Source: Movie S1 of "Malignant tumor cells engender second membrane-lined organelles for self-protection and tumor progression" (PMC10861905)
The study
The authors study what they call cytocapsulas, membranes they describe as lying outside the plasma membrane of cancer cells, and the tubes made from them. They use cancer cell lines grown in a 3D culture matrix and sections of patient tissue.

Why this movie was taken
It is part of the in vitro work on the mechanics of the cytocapsula. It shows one tumorsphere (a ball of cells) of Bxpc3 human pancreas cancer cells in the culture matrix, filmed by inverted bright field microscopy. There is a single panel, with no fluorescent marker and no drug treatment mentioned. According to the paper, the tumorsphere sits inside a large cytocapsula, with a wide fluid-filled gap, the lumen, between the tumorsphere edge and the cytocapsula membrane. Spike-like structures in the lumen are called cytocapsular spikes; their composition is unknown. Tiny white particles are called cytocapsulasomes. No clock or scale bar is visible in the frames supplied, and the frame interval is not stated. The file has 2008 frames but only about 402 distinct ones, so many are repeats.

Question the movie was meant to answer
What do the small particles, the spikes and the surrounding membrane do over time, if anything?

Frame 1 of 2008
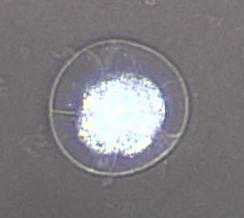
Bxpc3 pancreatic cancer cells have packed together into a tumorsphere, suspended in a fluid-filled lumen that, according to the authors, is enclosed by a shared cytocapsula membrane. Cells in such spheroids generally hold together through cell-cell adhesion, and they can secrete, shed vesicles and pull on their surroundings. The movie asks whether the boundary, the spikes and the particles the authors call cytocapsulasomes are static or moving.

At the start the enclosure is intact and nearly circular, about 1.6 times as wide as the tumorsphere. That roundness would suit a membrane under even tension around fluid, but a smooth cavity wall in the gel could look the same, and bright field cannot identify its composition. The cell mass is compact with a slightly uneven edge; it is too overexposed to show single cells or their viability.

Several spikes cross the lumen: a straight one runs from the boundary to the tumorsphere, a short one projects inward on the opposite side, and fainter, partly curved ones lie elsewhere. They could be tethers bearing load, or passive strands or folds. A few particles sit in the lumen, one beside the straight spike. They may be vesicles or debris, and one frame cannot show whether they drift, diffuse or are transported.

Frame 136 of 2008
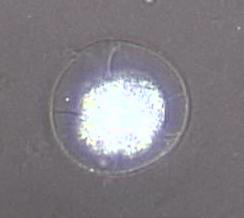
The tumorsphere and its enclosure hold their size and shape, so any pull from the spikes or pressure in the lumen is balanced or too weak to show over this interval. The clearest motion is in the particle beside the straight spike, which creeps about 4% of the enclosure's width away from it while the spike stays put. It is therefore not riding along that spike at this stage; slow diffusion or fluid drift would suffice, though one short track cannot exclude active transport.

The lumen holds two curved spikes at different depths, and a late focus shift exchanges one for the other. The spike that arched from boundary to tumorsphere at the start blurs, while a neighbour bowed the opposite way sharpens where only a faint strand had lain. Growth of one and retraction of the other are unlikely, because the boundary, the straight spike and the particles change contrast at the same moment. The bends argue against taut, straight tethers, although either spike could be stiff and naturally curved.

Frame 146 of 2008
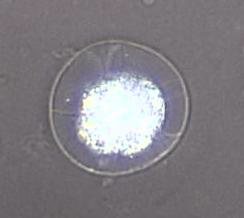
The tumorsphere and its enclosure do not visibly change. A rapid focus change accounts for nearly all the differences, so it reveals how the system is arranged in depth. The oppositely bowed spike fades and the first curved spike begins to return faintly while the boundary sharpens at the same diameter, so neither was necessarily retracted or broken. This supports the earlier reading that two persistent spikes lie at different depths.

The straight spike is now bright near the boundary and dark near the tumorsphere. It may slope through the lumen, touching the two at different heights. The short spike on the opposite side stays crisp where it meets the boundary, so the two probably share a plane there. The boundary shows no new indentation at either spike, giving no sign of a fresh pull.

The particle beside the straight spike barely moves, and its dimming fits defocus. Another particle on the curved spikes' side of the lumen probably came into focus rather than being released.

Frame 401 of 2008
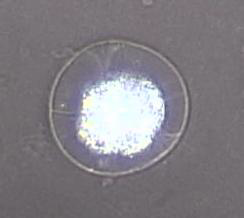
Particles in the lumen now move beside the spikes, and one comes to rest on, or over, a spike. Early in the interval a particle close to the first curved spike drifts toward it and fades as a bright spot strengthens on the spike's middle. That spot then keeps its place to within about 1% of the enclosure's width whenever it is in focus. It may be a particle that has stuck to the strand, but the spot was already faint before the other faded, and overlap in depth is possible. Another particle travels about 5% of the width toward the boundary, roughly alongside the oppositely bowed spike, until it merges with a spot near that spike's outer end. This could be movement along a strand, or drift that happens to run parallel.

The particle beside the straight spike turns back, drifting about 5% toward both spike and boundary. A fainter particle farther from the spike shifts the same way by about 3–4%, which would fit weak circulation, although both could be diffusing.

The spikes persist. The first curved spike and the straight one, continuous from boundary to tumorsphere, are sharp through most of the interval; as focus shifts at the end they fade and the oppositely bowed one returns along its path. The enclosure and cell mass keep their outlines.

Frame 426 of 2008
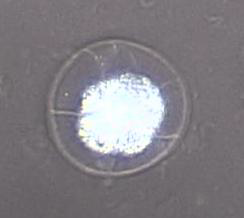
The system holds still mechanically, while a change of focus, which blurs the boundary and sharpens the strands, shows that spikes bridge the lumen at another depth. The spike on the side opposite the straight one now reaches from boundary to tumorsphere, so its short appearance at the start was probably defocus rather than a true free end. The straight spike continues as a dark line over the tumorsphere's margin, so it may pass above or below the edge or insert among the cells. Bridges on opposite sides could help centre the cell mass, but nothing deforms to show they bear load.

The particle beside the straight spike fades as the one farther from it sharpens, about 8% of the enclosure's width away. Both are faintly visible together during the change, so these are two particles at different depths, and the apparent jump is not transport. The spot on the first curved spike sharpens again at the same place, which suits a particle held on the strand. Two further particles come into focus between it and the tumorsphere, but overlap in projection does not prove attachment.

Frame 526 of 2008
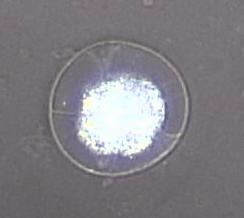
The enclosure, spikes and tumorsphere remain mechanically quiet, while repeated refocusing through the lumen shows that the spikes are a lasting scaffold at several depths. The spike opposite the straight one spans the gap when the boundary is blurred, then looks short again once the boundary sharpens, with its outer attachment unmoved. That supports the view that it had not grown. A fine, straight strand also comes into view between the curved spikes and this one, then fades, so more spikes probably lie away from the enclosure's widest plane.

The farther particle near the straight spike creeps about 3–4% of the enclosure's width toward the spike. As focus returns, it fades and the nearer particle sharpens in its place; the two are briefly seen side by side, so the remaining step is a change of particle, not a jump. The spot on the first curved spike does not move, whereas a particle closer to the tumorsphere shifts inward by about 3%. This contrast suits one particle held on the strand and another free or loosely tethered.

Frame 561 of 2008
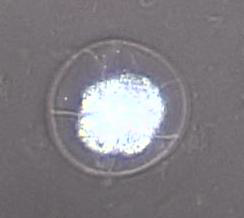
The enclosure and tumorsphere stay mechanically quiet, while refocusing, which softens the boundary, shows spikes spread around much of the lumen. The straight spike and the one opposite it again bridge the gap, with the straight one continuing as a dark line over the cell mass. A fine strand between the curved and opposite spikes returns, and another strand is clear across the lumen on the side facing away from the curved spikes. Spikes placed around the tumorsphere could hold it in position from several sides, but neither surface bends at a contact, so tension remains a guess.

The signal near the straight spike passes from the nearer particle to the farther one, about 3–4% of the enclosure's width away, with both visible separately midway, so the shift is focus rather than transport. The spot on the first curved spike returns at its old place. A small bright particle also appears just outside the tumorsphere's margin, beyond the curved spikes. It could have been released by the cells, but coming into focus or out from behind the cell mass would look the same.

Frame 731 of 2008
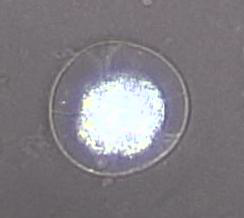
Several lumen particles are mobile while the structures around them hold still. The farther particle near the straight spike creeps gradually away from the spike by about 4% of the enclosure's width, with spike and boundary unmoved. The particle beside the tumorsphere slides about 6% along the cell mass's margin, staying close to it, before it defocuses. It may be rolling or diffusing over the cells, or drifting past at another depth. A particle between the curved spikes also moves, closing on its neighbour, while the spot on the first curved spike stays in place until focus is lost. So adhesion to a strand is plausible for that one, and Brownian motion or weak flow for the others.

As focus then moves, the nearer particle by the straight spike returns while the farther dims, and both remain visible side by side, too long to be a blend of two moments.

The spikes fade as the boundary sharpens, with no visible recoil of the tumorsphere or indentation of the boundary, so defocus is likelier than breakage. The opposite spike shows two fine lines near its outer end, which could be neighbouring strands, edges of one thicker spike, or a defocus effect.

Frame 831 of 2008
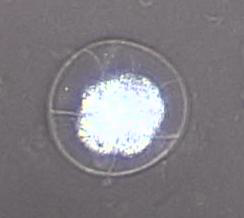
The two particles near the straight spike now creep the same way. Visible together for most of the interval, each moves about 3% of the enclosure's width away from the spike, the nearer one after first edging toward the boundary and back. Similar headings make a weak drift of the lumen fluid plausible, although two independent Brownian tracks could match by chance and loose tethers remain possible.

The spikes form a multi-sided scaffold. As focus leaves the boundary's sharpest plane, the straight, first curved and opposite spikes, a fine strand between the latter two, and the strand facing away from the curved spikes all become visible together. They appear along their earlier paths, so growth is unlikely. The opposite spike's two lines give way to a bright strand with a dark edge, favouring optical edges of one spike over two neighbours. The tumorsphere and enclosure keep their outlines, leaving any tension undetected.

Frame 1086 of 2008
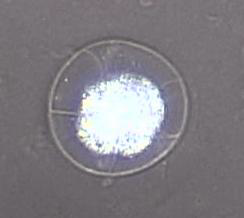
The lumen lets its particles wander, each on its own course, while everything around them holds still. The farther particle keeps moving away from the straight spike, covering about 7% of the enclosure's width in roughly the first third of the interval, then stops advancing and jitters by 1–2%. The nearer, fainter one instead drifts toward the boundary by about 5–7%, coming close to its inner edge before backing off slightly, and stays at nearly the same distance from the spike. Different headings weaken the idea of one uniform current and suit Brownian motion or separate tethers, though flow could differ with depth.

The particles between the curved spikes no longer keep their earlier arrangement, which weakens the idea of a fixed, tethered cluster there, but focus prevents matching them individually.

The opposite spike loses its inner part from view and again splits into fine lines at its outer end as the boundary sharpens, which fits defocus. With attachments and outlines unchanged, there is no sign of retraction or release of tension.

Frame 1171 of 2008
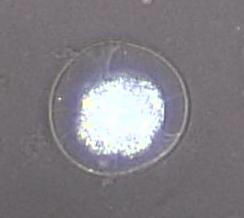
The lumen's two curved spikes again trade visibility, while its particles keep wandering. Focus moves away, back and away again. Each time it moves away, the straight and first curved spikes fade and the oppositely bowed one sharpens along the path it showed early in the movie, from near the boundary to the tumorsphere. The first curved spike returns along its own path in between, which supports two separate, lasting spikes at different depths rather than one that swings or is rebuilt. The bend in both argues against simple taut cables.

The particle nearer the straight spike drifts about 2% of the enclosure's width toward the tumorsphere, backing away from the boundary it had approached. The farther one shifts about 4%, mostly away from the spike, before fading with focus. Their different headings suit independent Brownian motion or loose tethering better than one uniform current, though flow could vary with depth. The enclosure and tumorsphere keep their outlines, giving no sign of contraction or swelling.

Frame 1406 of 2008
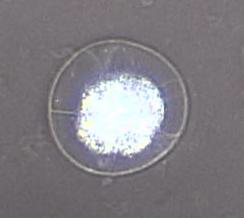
The lumen's two particles near the straight spike reverse course, only partly in step. Over roughly the first half of the interval the nearer one creeps about 3% of the enclosure's width toward the boundary and slightly toward the spike, while the farther one, after a small early retreat, moves about 3% toward the spike without nearing the boundary. Then both shift toward the tumorsphere, by about 2% and 3%, the farther one also backing away from the spike. The later agreement keeps a weak, changing circulation plausible, but the different headings before it fit independent Brownian motion or tethering equally well. Neither particle follows a spike.

The first curved spike and its oppositely bowed neighbour are faintly visible together, confirming two separate strands that appear to converge near the tumorsphere, at least in projection. As focus changes, the straight spike returns along its old path and the opposite spike keeps its outer attachment. The scaffold, enclosure and cell mass therefore show no growth, breakage or contraction.

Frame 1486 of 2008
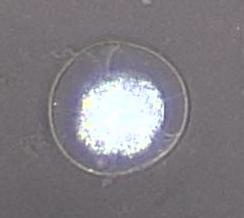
The lumen fluid may be carrying its particles together: both particles near the straight spike creep gradually toward it, the nearer one by about 2% of the enclosure's width and the farther one by about 2–3% before it is lost to defocus. The nearer one also drifts slightly toward the boundary. This stretch of similar motion modestly favours weak circulation over purely independent Brownian motion, though the headings differed earlier, two particles are too few to map a flow, and loose tethers remain possible. By contrast, a particle at the boundary, on the side facing away from the curved spikes, stays put and may be stuck there.

The scaffold is unchanged for most of the interval. Only at the end, as focus shifts, does the straight spike fade and the oppositely bowed strand sharpen along its earlier path, reaching from near the boundary toward the tumorsphere. Neither surface recoils or indents, so the spikes show no sign of breaking or pulling.

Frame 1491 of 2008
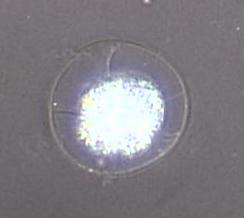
The enclosure, scaffold and tumorsphere show no mechanical change; a single abrupt focus shift, which softens the boundary, brings the straight spike back along its old path. It now appears dark from boundary to tumorsphere. Growth or reattachment would be unlikely to restore a whole strand in one step without any pull on either surface, so the spike had probably persisted out of focus.

The oppositely bowed strand sharpens at the same time and continues to the tumorsphere's margin, while its outer end looks forked. That could be a branching anchor at the boundary, or overlap with another strand at a different depth. Another fine strand sharpens across the lumen much nearer the opposite spike than the fine strand seen at the first refocusing; it has shown before in this same plane, so the two are probably separate spikes at different depths. The opposite spike again shows as thin, nearly parallel lines beside its unchanged outer attachment.

The visible particle near the straight spike scarcely moves, so this brief step neither supports nor weakens circulation. The particle at the boundary also stays put, consistent with being stuck there.

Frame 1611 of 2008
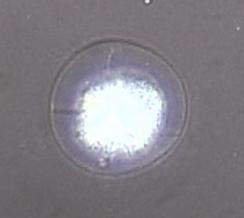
The enclosure, spikes and tumorsphere stay mechanically still, while the particle near the straight spike slowly settles against the boundary. With focus fairly steady for most of the interval, it creeps about 2% of the enclosure's width toward the boundary and toward the straight spike's outer end, continuing its earlier heading. Weak flow, diffusion close to the membrane or sinking along a sloping wall would all fit. The boundary particle on the side facing away from the curved spikes again holds its place, so any current is too local or too weak to dislodge it.

A late focus shift then dims the moving particle to a faint spot on the boundary and hides the fixed one, so their loss is not evidence of release or uptake. A stationary blur between the tumorsphere and the boundary, on the same side as the fixed particle, resolves into a small cluster of particles, which probably rested there already. The opposite spike's parallel lines give way to one fine strand, further favouring optical edges of a single spike. The straight and oppositely bowed spikes keep their paths, without visible recoil or indentation.

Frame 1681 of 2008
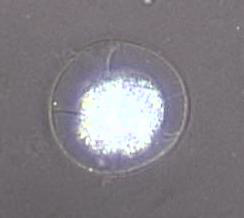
The enclosure, spikes and tumorsphere remain mechanically still, and part of the lumen's particle population seems held in place. For most of the interval focus is steady, and the small cluster between the tumorsphere and the boundary, on the side facing away from the curved spikes, keeps its position without visible wandering. It may be stuck to a surface or strand, or simply be too large to diffuse visibly.

A late focus change then brings back the boundary particle at its former site, which supports defocus rather than release or uptake. The particle near the straight spike also returns, but about 2% of the enclosure's width farther from the boundary and the spike than where it was last sharp, so it had probably not been captured there; the focus change may exaggerate this step.

The straight and oppositely bowed spikes sharpen along their old paths. The opposite spike again shows two lines, but they meet near the boundary and appear to spread apart toward the tumorsphere. That somewhat weakens the view that they are optical edges of one spike; two strands sharing an anchor are again plausible. Neither surface recoils or indents.

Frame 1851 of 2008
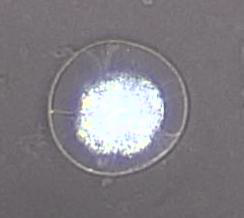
A lumen particle reaches the outer end of the straight spike, or at least overlaps it in projection, while the spike, enclosure and tumorsphere hold still. The particle first closes on the boundary, then creeps beside it toward the spike, covering about 6–7% of the enclosure's width in all. It keeps this heading through several focus changes, so defocus alone is unlikely to explain the motion. Slow lumen flow, sinking along a sloping wall or diffusion along the membrane could each carry it there, and active transport is not excluded. Whether it has been captured at the spike's anchor is unknown, because the two may lie at different depths and the anchor itself may add to the bright spot.

The boundary particle and the small cluster stay put, so any current is either local or too weak to dislodge them. As focus shifts, the curved spike and its oppositely bowed neighbour become faintly visible together and again converge toward the tumorsphere, without recoil or indentation.

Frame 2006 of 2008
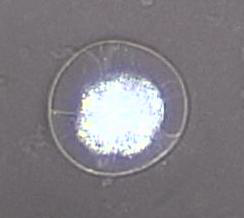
The particle at the outer end of the straight spike moves back and forth rather than steadily. It stays at the boundary at first, moves inward by about 2% of the enclosure's width, returns almost to the boundary, then moves inward again and ends about 2% in, roughly in line with the spike but dipping briefly off its axis. This weakens the idea that it was captured at the anchor, and also the idea of directed transport. Confined diffusion, a loose tether or sliding to and fro along the strand would look alike over so short a path.

The rest of the system holds still. The first curved spike sharpens along its old path and particles near it come and go with focus, so neither growth nor release is shown. The small cluster and boundary particle keep their places.

Across the movie, the enclosure, spikes and tumorsphere behave as a stable assembly with a few particles wandering slowly in the lumen. Without visible deformation or recoil, the movie cannot show whether the spikes carry load.

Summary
Bxpc3 cells form a compact tumorsphere in a wide lumen, inside a smooth enclosure that the authors identify as a cytocapsula. Spikes bridge the gap at several depths and on several sides, and could hold the cell mass in place. Frame numbers are the only times available.

From frame 1 to frame 2006 the enclosure and tumorsphere keep their size, outline and relative position, so any pressure or pull stays balanced or too weak to see. Refocusing hides and restores spikes along the same paths. Two oppositely bowed spikes trade visibility as early as frame 136 and again by frames 401, 1171 and 1491, and at frame 426 the spike opposite the straight one spans the gap.

Lumen particles are the moving part. Two near the straight spike can be told apart from early on and swap in focus at frames 401–426, 526 and 561. They drift the same way in some intervals (731–831, 1406–1486) and differently in others (831–1086). One approaches the boundary by frame 1086, reaches the straight spike's outer end in projection by frame 1851, then moves in and out. Others stay fixed.

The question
The movie answers partly. A few particles wander slowly and change direction (frames 146–401, 561–1086, 1086–1406 and 1681–2006), and one slides along the tumorsphere's margin (561–731). A boundary particle and a small cluster stay put whenever they can be seen, and a spot on the first curved spike holds its place from about frame 230 to 690. Spikes persist with fixed outer attachments; their comings and goings follow focus (frames 136, 426, 1086 and 1491), so growth, breakage or retraction is not shown. The surrounding membrane keeps its shape, without visible contraction, swelling or indentation (compare frames 1 and 2006).

The movie does not establish what moves the particles, whether they are released or taken up, whether spikes bear load, or what the boundary is made of. Without a frame interval, no speeds can be given.

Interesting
First, mobile and stationary particles share one lumen. The stationary ones may adhere to the boundary or a strand, while the others move by diffusion, weak flow or loose tethering. The contrast is fairly sure, the cause is not. Timed 3D tracking with inert beads added to the lumen would separate flow from diffusion.

Second, particles may interact with spikes. A spot stays on the first curved spike after a nearby particle drifts toward it, another moves roughly alongside the oppositely bowed spike toward the boundary (both frames 146–401), and a third moves to and fro in line with the straight spike (1851–2006). Sticking or sliding is possible but weakly supported, since depth is unknown and the last motion is not directed. Confocal tracking, with cytoskeletal inhibitors if the spikes prove to contain filaments, would test it.

Third, two spikes bow in opposite directions and seem to converge near the tumorsphere (frame 1406), and one has a forked outer end (frame 1491). Separate strands are well supported; shared or branched anchors are a guess, as is slackness, because a bend could be natural stiffness. 3D imaging would resolve the junctions, and laser cutting would reveal tension as recoil of the strand or a shift of the tumorsphere.

